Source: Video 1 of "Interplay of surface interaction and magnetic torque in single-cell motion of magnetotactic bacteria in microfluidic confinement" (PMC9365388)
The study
The authors enclose one or a few Magnetospirillum gryphiswaldense (strain MSR-1) cells in small circular chambers moulded in PDMS, track them with and without an applied magnetic field, and compare the tracks with simulations. The cells have a spiral body, typically about 3 µm long, with a flagellum at each pole, and carry magnetosomes that give them a magnetic moment.

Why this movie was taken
It is a representative recording with no magnetic field (the ambient field is cancelled). Bright-field, 40× air objective, unlabelled cells, seen from one side of a flat trap of 45 µm radius and 10 µm height. The large ring is the trap wall. Traps of this size held more than one bacterium. The red dots and lines are not explained in the caption; they are most likely the positions found by the tracking software, which can lose a cell, so gaps may be technical. Recorded at 50 frames per second (20 ms apart) and described as real time; no clock or scale bar.

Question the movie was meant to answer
How do these bacteria move, and where in the trap, when no magnetic field guides them?

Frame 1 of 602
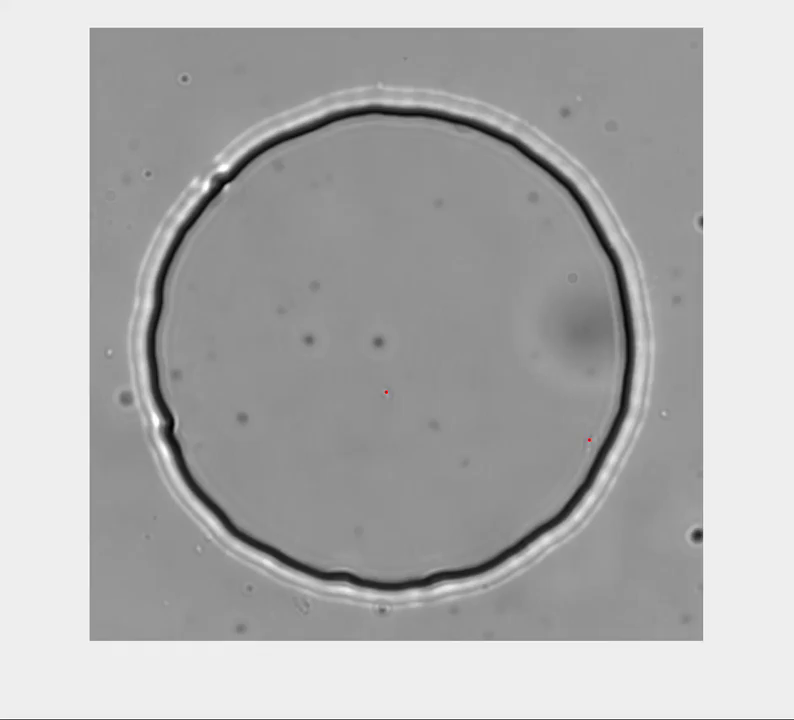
Magnetospirillum gryphiswaldense swims by rotating a flagellum at each pole of its spiral body. Ion-driven motors turn these flagella, and from other work, switching their rotation lets the cell back up without turning around, swapping which pole leads. Inside, magnetosomes, membrane-bound magnetite crystals usually arranged in a chain, act as a compass needle: a field twists the whole cell into line, while the flagella provide the thrust. Here the ambient field is cancelled, so that aligning torque should be absent. Heading should then depend on propulsion, reversals, rotational diffusion and encounters with surfaces, perhaps also on oxygen sensing. The 10 µm-high chamber is only about three body lengths deep, so the cells also swim close to its floor and roof. The experiment asks whether such cells roam the interior or gather along the curved side wall, as self-propelled swimmers often do when confined.

At the start, the tracker marks two positions, probably two bacteria: one in the open interior, less than 10 µm from the centre, the other a few micrometres from the side wall. Cells therefore seem to occupy both environments, but a single frame cannot show whether either is swimming, which way it is heading, or whether the wall is holding the outer one.

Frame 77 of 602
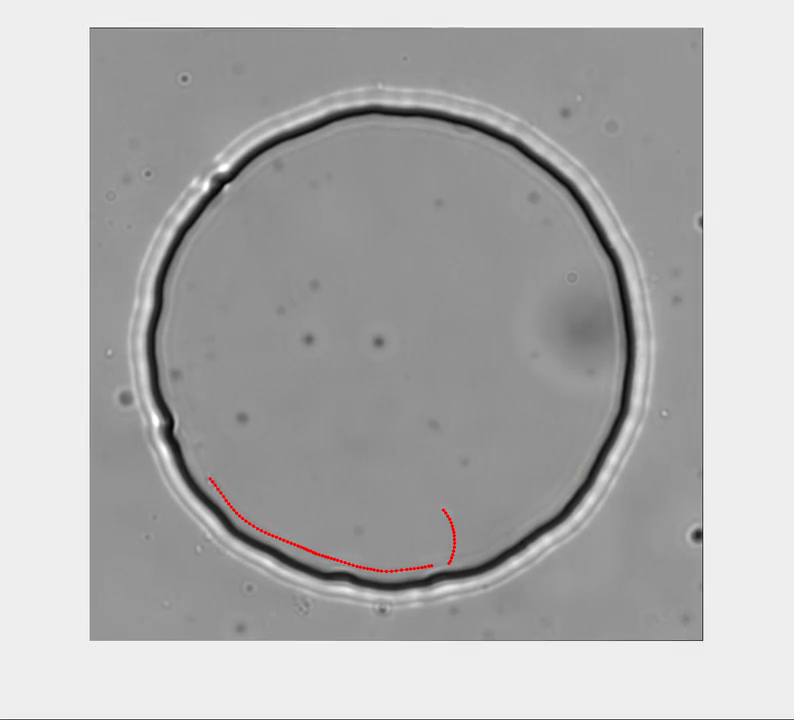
Both bacteria are swimming under flagellar thrust, and the earlier uncertainty about the outer one is resolved: it follows the side wall through about a third of the circumference in 1.5 s. Its track breaks in places, but the pieces fit one cell at about 55–60 µm/s at the stated frame rate. Probably the concave wall turns the cell as it pushes outward, and propulsion then carries it along the surface; hydrodynamic attraction could add to this.

The interior cell swims at similar speed but turns by more than 120° within half a second, then runs to the wall and reaches it at about 1.2 s. Rotational diffusion alone would rarely turn a 3 µm cell that fast, so drag near the floor or roof, or uneven flagellar action, is more likely. It shows no clear backtracking. The wall does not keep it: after a tracking gap of about 0.16 s, a track starts at the surface some 8 µm farther along, in the sense opposite to the other cell, and grows inward to 12 µm off by the end. The spacing fits the same cell at about 50 µm/s, so it probably slid briefly along the wall and left again.

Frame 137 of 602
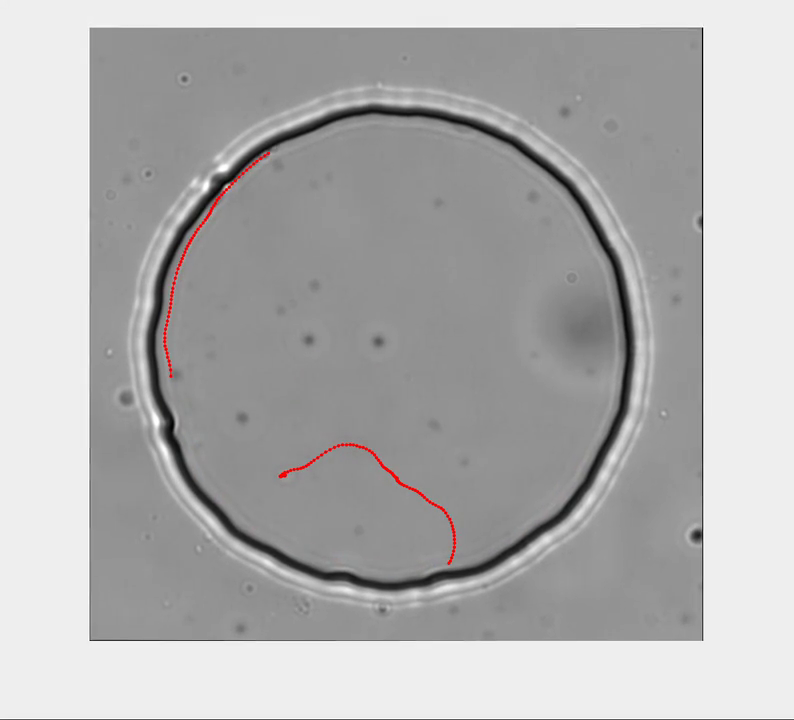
The two bacteria now behave differently: one keeps cruising along the wall, while the other swims in bursts through the interior. The wall cell covers about another quarter of the circumference in 1.2 s at roughly 60 µm/s, passing two small irregularities without leaving. Its track breaks once, but the gap fits uninterrupted swimming by the same cell. With no aligning field, sustained thrust plus the wall's repeated reorientation probably suffices to hold it there.

The cell that had just left the wall keeps heading inward, so a boundary contact need not lead to capture. It slows until it advances only about 2 µm in 0.2 s, resumes much the same heading, speeds up to nearly 60 µm/s while curving, then slows and almost halts for the last 0.3 s. The first pause therefore was not a completed reversal. Poorly coordinated flagella, an aborted motor switch or brief surface contact could explain these stalls, as could tilting toward the floor or roof, where forward motion is hidden in this view.

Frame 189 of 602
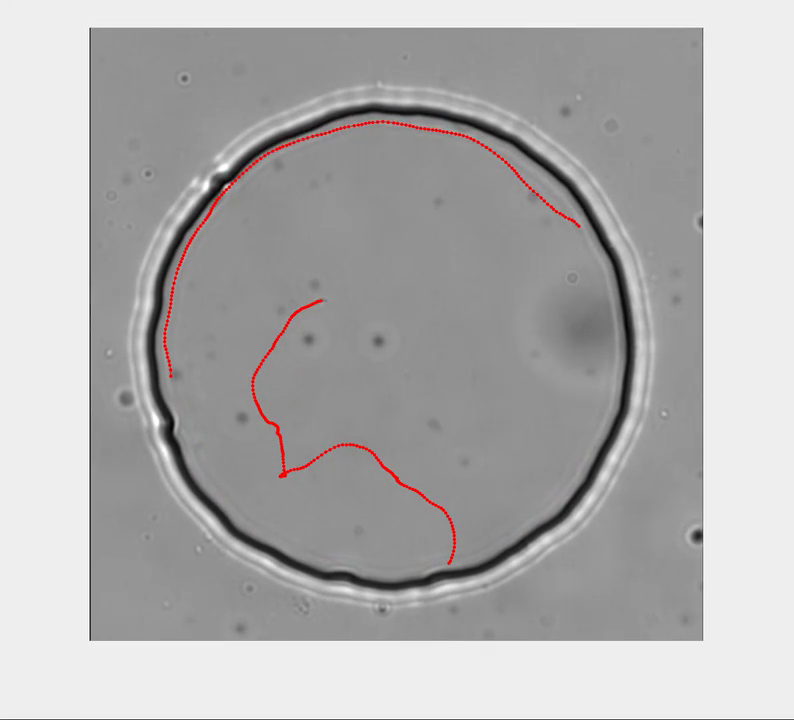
The interior bacterium's stall now resolves into a sharp change of course. It turns by roughly 110° where it had almost stopped and leaves at several tens of µm/s without retracing its path. Body diffusion is too slow for this, so active flagellar switching is probable: a reversal combined with body reorientation, or briefly uncoordinated flagella. Contact with the floor or roof could also pivot the cell, and its leading pole cannot be resolved. It stalls again within 0.2 s, covers only about 2 µm, accelerates to about 60 µm/s as it curves past the interior, then slows to half that. Thrust, or its in-plane component, thus keeps varying.

The wall bacterium holds about 65 µm/s, but its hold on the wall is looser than it appeared. It cuts inward to roughly 5 µm from the wall, then bends back toward it. Swimming straight where the wall curves away from its path would not open this gap, so a small steering change is likely; its outward return fits continued propulsion into a concave boundary.

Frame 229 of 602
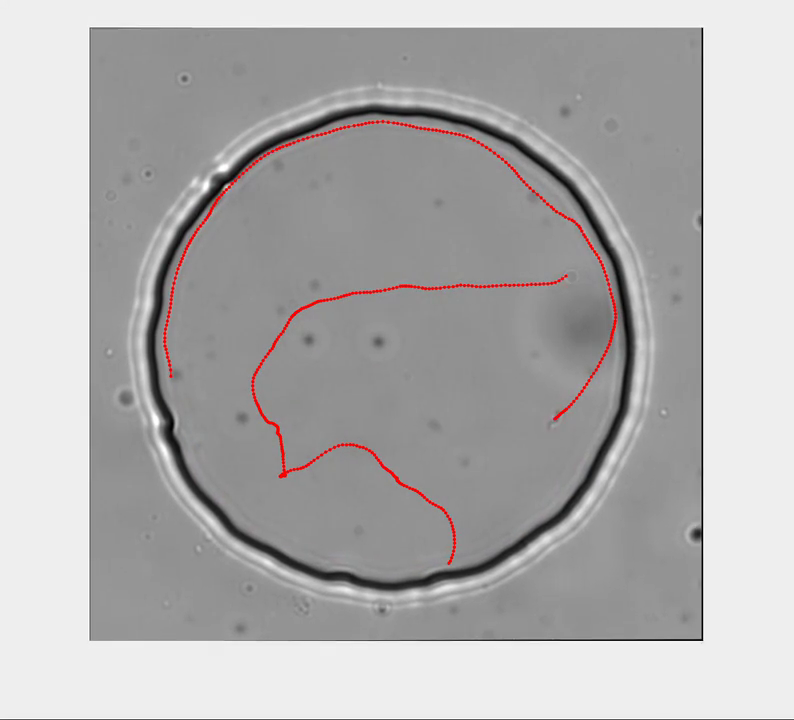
The two bacteria begin to trade zones: the wall follower leaves the boundary as the interior cell runs toward it. The wall cell regains the surface, then turns inward at roughly 30° to the local tangent. By the end it is about 11 µm from the wall and has slowed within about 0.15 s from roughly 60 to 20 µm/s, without reversing. Its partner was still some 35 µm away at departure, so collision is ruled out. Wall contact alone should align a cell along the surface, so flagellar steering, floor or roof drag, or an uneven stretch of wall probably tipped it inward. Wall residence thus looks long but temporary, less secure than I first suggested.

The interior cell recovers from its slowdown and swims about 47 µm in 0.8 s, nearly straight until a small bend about 9 µm from the wall. Thus without magnetic alignment, coordinated flagella can sustain a straight run over some fifteen body lengths, and such runs probably deliver cells back to the wall.

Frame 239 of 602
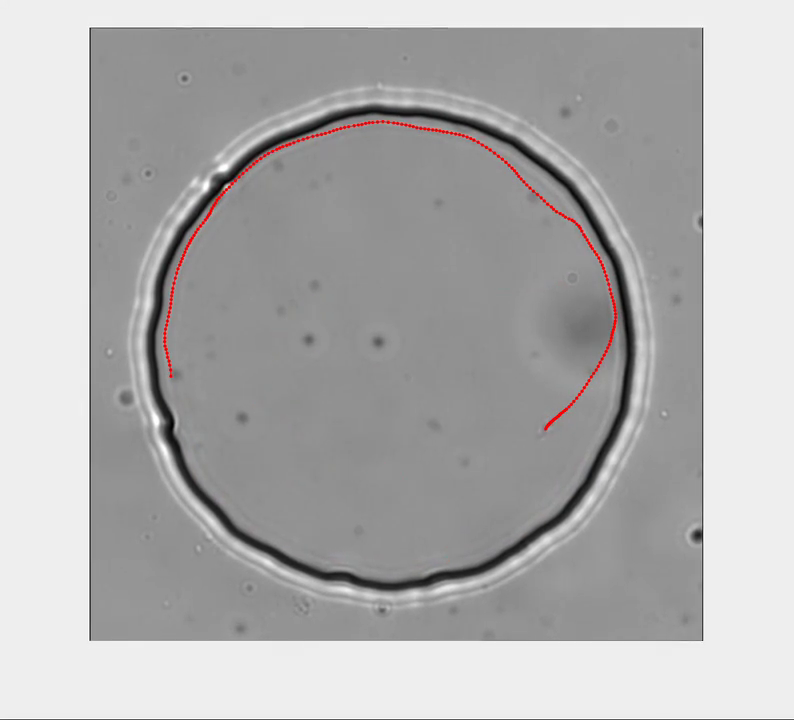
The bacterium that left the wall stays nearly stalled: it advances only about 3 µm in 0.2 s, roughly 15 µm/s, continuing the sharp loss of speed that followed its departure. It keeps nearly the same heading about 12 µm from the side wall, so neither that wall nor its partner, some 30 µm away when last tracked, is braking it. Both cells have now slowed in open fluid, which suggests that stalling belongs to how they swim. Opposed or weakened flagellar rotation, perhaps the start of a motor switch, is plausible, but tilting or dragging near the floor or roof would look similar. No reversal has occurred yet.

The inbound cell swims at about 60–70 µm/s until it is some 2–3 µm from the side wall, about one body length, so the two have now traded zones. Its track then stops. Detection probably failed beside the wall's dark edge, so its reorientation there is not shown. Its earlier small bend lies beside a stationary particle, so contact may have deflected it.

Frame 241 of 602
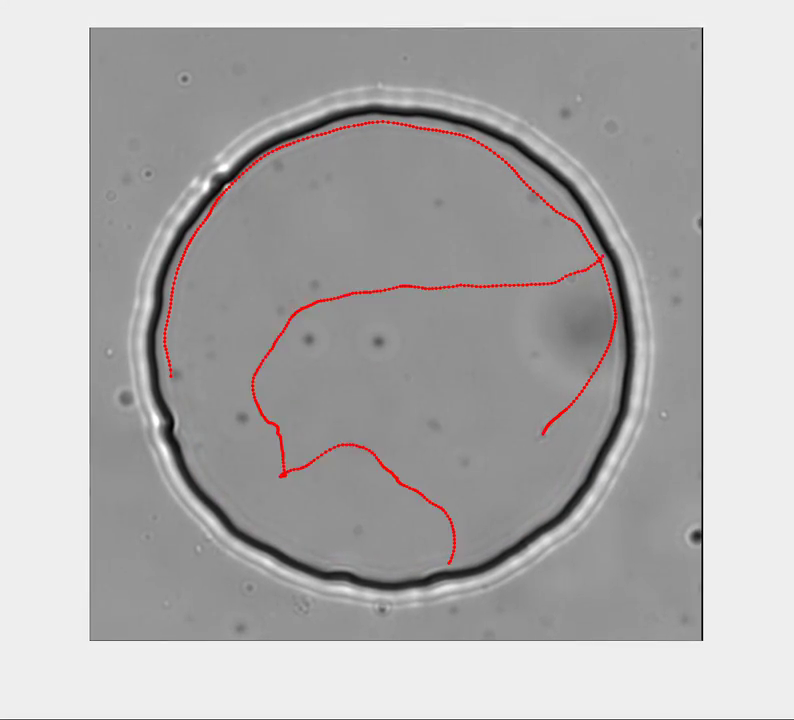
The former interior bacterium has almost stopped against the side wall. Its track, missing a moment ago, returns as one continuous path from its departure near the wall to within about 2 µm of another stretch of it, so the dropout was only a detection gap. After coming within about a body length at 60–70 µm/s, the track advances only about 1 µm in the next 0.12 s, as expected if the wall blocks a cell that meets it steeply. The whole crossing covers roughly 140 µm and includes stalls, a sharp turn and a long run, so without magnetic alignment a cell can explore the interior for seconds before propulsion brings it back to the wall. The track ends in a hook of about 1 µm, perhaps the cell beginning to pivot on contact, but localisation error beside the dark edge could produce the same shape.

The bacterium that left the wall still moves forward, advancing about 1 µm on a slightly altered heading. Its stall is therefore incomplete, with no reversal yet, though 40 ms is too short to tell whether thrust is recovering.

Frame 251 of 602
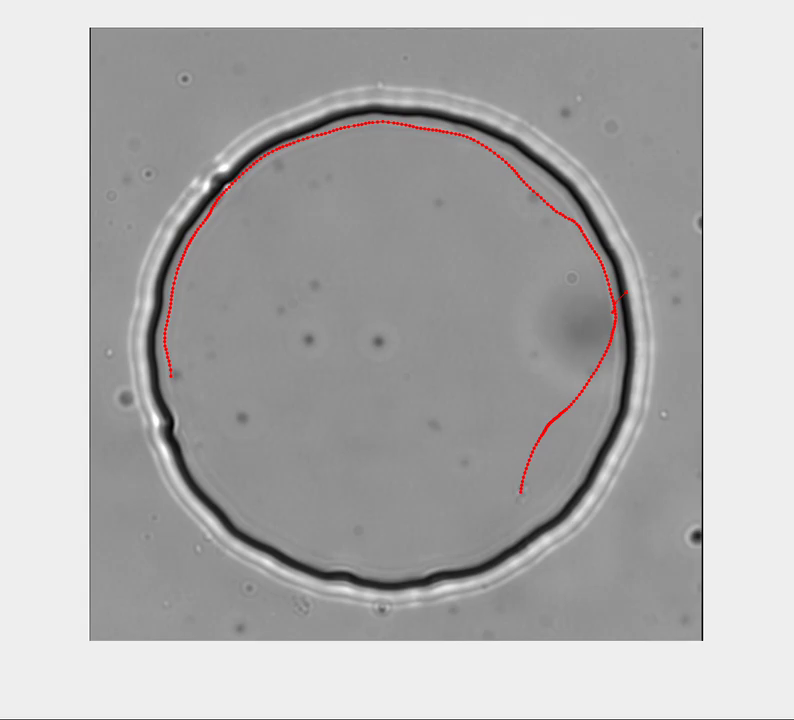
The bacterium that left the wall has recovered its thrust: it swims about 12 µm in 0.2 s, back to roughly 60 µm/s, and still in the forward direction. Its slowdown was therefore a pause without a completed reversal. As it recovers, it steers outward by about 35° along a smooth arc and now approaches the side wall obliquely, about 8 µm away. The wall is too distant to push it round, and diffusion would rarely turn a cell this much so quickly. Flagella regaining coordination could restore speed and shift heading together, though release from drag at the floor or roof would look similar.

The second bacterium's path is no longer drawn, which is a tracking loss and not evidence that it stopped. A brief new trace beside the wall, about 10 µm on from its arrival point, would fit it turning to cruise along the surface at about 50 µm/s. But this trace jumps onto the wall edge, so it may be a false detection.

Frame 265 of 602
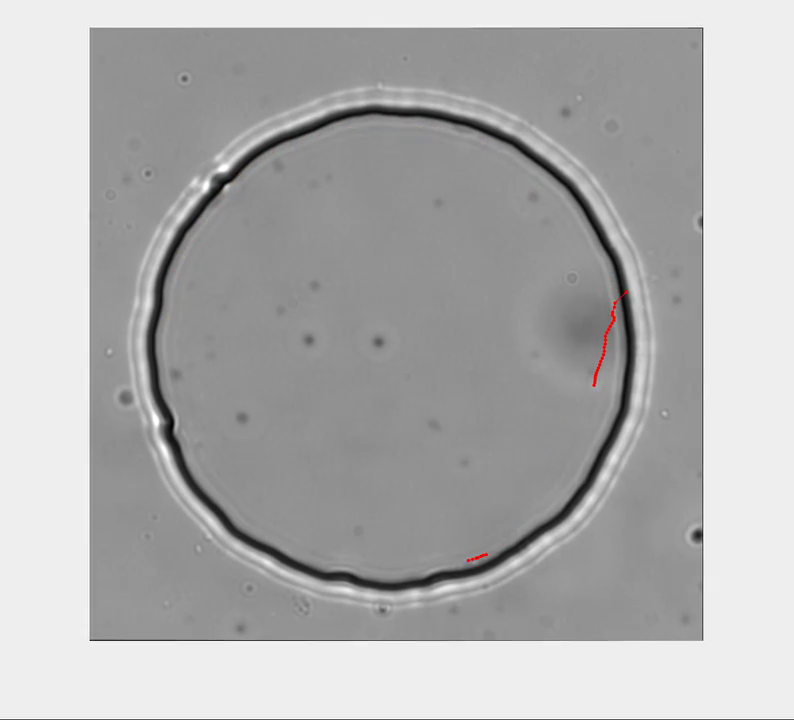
The bacterium that had wandered inward is captured by the side wall again. Keeping its 60 µm/s, it comes within about one body length of the surface, turns by roughly 60° in about 0.1 s and leaves nearly parallel to it, about 2 µm off. A turn this close to the wall, ending along the tangent, fits contact torque plus continued propulsion. It circulates in the same sense as before, so it was redirected without reversing. Its track breaks here, but the new piece fits the same cell.

The trace I doubted is a real swimmer, almost certainly the second bacterium: only its first jump onto the wall edge was an error. It turned to follow the wall briefly, then peels inward at 10–25° to the tangent, reaching about 6 µm away and slowing from about 65 to 45 µm/s. The first cell left and slowed along this same stretch, which strengthens the case for a local cause, perhaps uneven wall or an obstacle on the floor or roof, though two departures could coincide by chance.

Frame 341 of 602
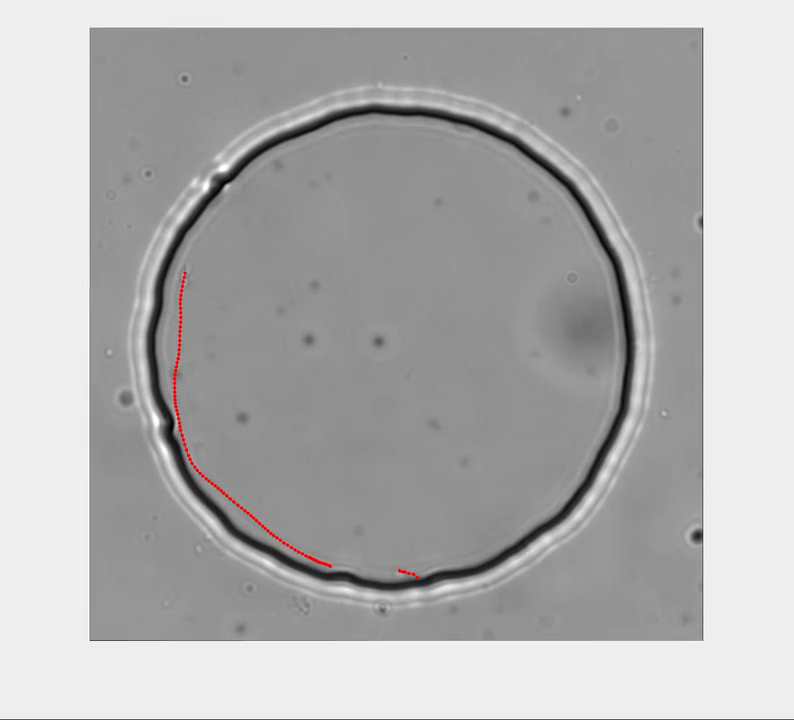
Both bacteria now patrol the boundary zone in the same sense, and neither shows a completed reversal. The first holds roughly 60 µm/s for a third of the circumference. It follows the wall as a series of nearly straight runs: it cuts across one arc about 3 µm off, meets the wall, turns inward by roughly 30° within a few micrometres, and continues past a notch at 2–5 µm off. This supports wall capture as repeated re-contact by a steadily propelled cell, with no continuous adhesion needed.

The second bacterium reached about 8 µm from the wall, then veered back outward by some 30° and regained the wall zone at about 50 µm/s. The first cell turned outward at a similar distance, so a shared local cause, perhaps at the floor or roof, gains support. On meeting the wall it slows, its track bunching into a hook, and then detection fails. A short trace 0.4 s later and only about 11 µm farther on is probably this cell; that spacing means less than 30 µm/s, so contact seems to have cost it speed, though edge detection is unreliable.

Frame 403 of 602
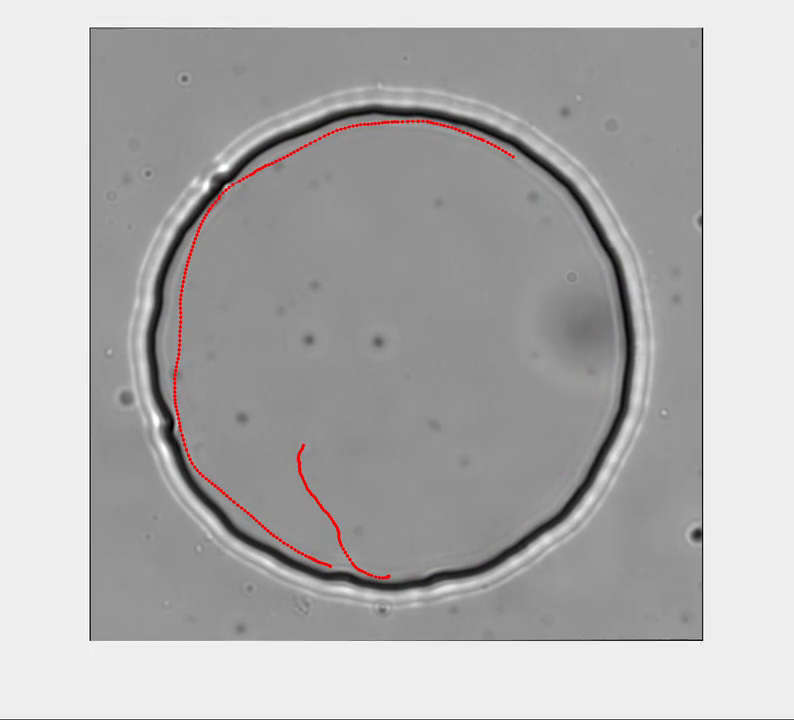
The two bacteria diverge again: one stays with the wall while the other escapes about 20 µm into the interior. The first covers roughly 75 µm at a steady 60 µm/s. Near the wall notch it turns inward, crosses the next arc on a nearly straight path up to about 4 µm off, then bends along the surface again. This strengthens the re-contact picture of wall following.

The other swimmer, probably the second bacterium, lingers beside the wall, where its track wanders over a few micrometres and then drops out; this supports the earlier suspected slowdown, though wall-edge detection errors blur it. It then moves along the wall at about 50 µm/s or more and turns inward by roughly 50° just before a small bulge. That bulge may have tipped it away, but flagellar steering could too, since it keeps bending in open fluid, far from wall and partner. Its speed drops to about 25 µm/s, rises to nearly 50, then falls to 30 as it turns again. Fluctuating flagellar coordination is plausible, with floor or roof drag the alternative; it makes no clear reversal.

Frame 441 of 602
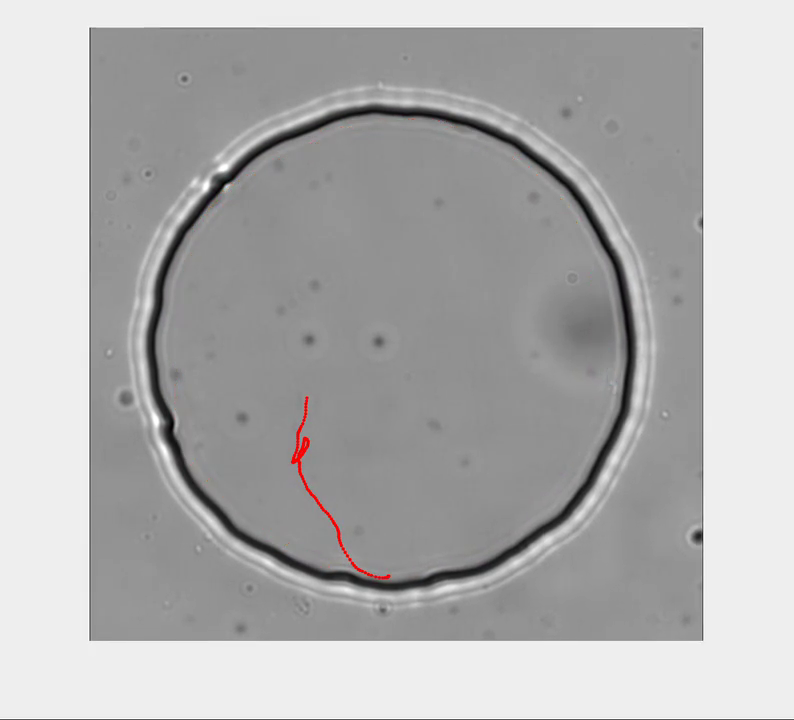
The interior bacterium now makes the movie's first clear back-and-forth: two near-reversals within about half a second. It creeps forward about 1 µm, turns through a hairpin only 1–2 µm wide, backs up 4–5 µm at roughly 20 µm/s, then turns again and swims about 12 µm, reaching about 50 µm/s. The hairpins are narrower than its body, and its final heading nearly matches the original. That favours paired switching of the polar flagellar motors over two U-turns, though the leading pole is unresolved. The preceding slowdown could be the lead-up to the first switch, strengthening a flagellar explanation for at least some stalls. Floor or roof contact remains possible, but the side wall and partner are too far away.

The other cell keeps circulating at about 65 µm/s, drifting to about 5 µm from the wall before converging again. Its track then vanishes, but a faint cell-like spot about 6 µm ahead suggests it is still swimming.

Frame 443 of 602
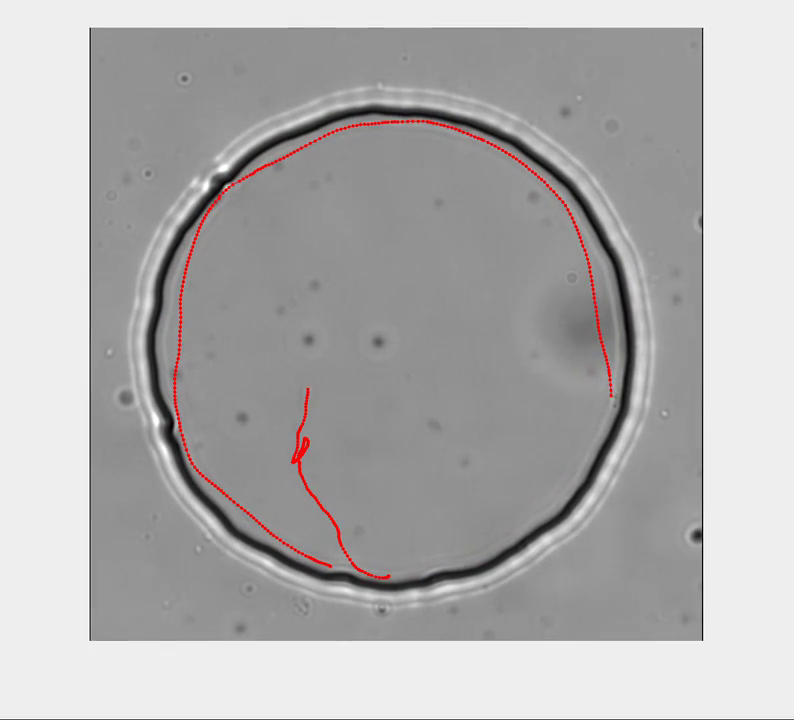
The wall bacterium was still cruising along the boundary through its dropout, which was technical, as the faint spot had suggested. Its restored track is one unbroken path of roughly 190 µm, about three-quarters of a lap, and ends beside a faint spot some 2 µm beyond the earlier one, matching 50–60 µm/s. Most of this path was swum earlier, over about 3 s judging from its speed, and only its last stretch is new.

Along all of it, the cell keeps the same sense without reversing. It passes both wall notches, cuts nearly straight across shallow arcs and drifts up to about 5 µm away before turning back. That supports wall residence as sustained flagellar thrust with repeated redirection by the concave surface.

The interior cell continues on its new heading at about 40 µm/s, so its second near-reversal has held so far. One cell reversing while the other does not could reflect chance, individual motor behaviour or surroundings; two cells cannot decide.

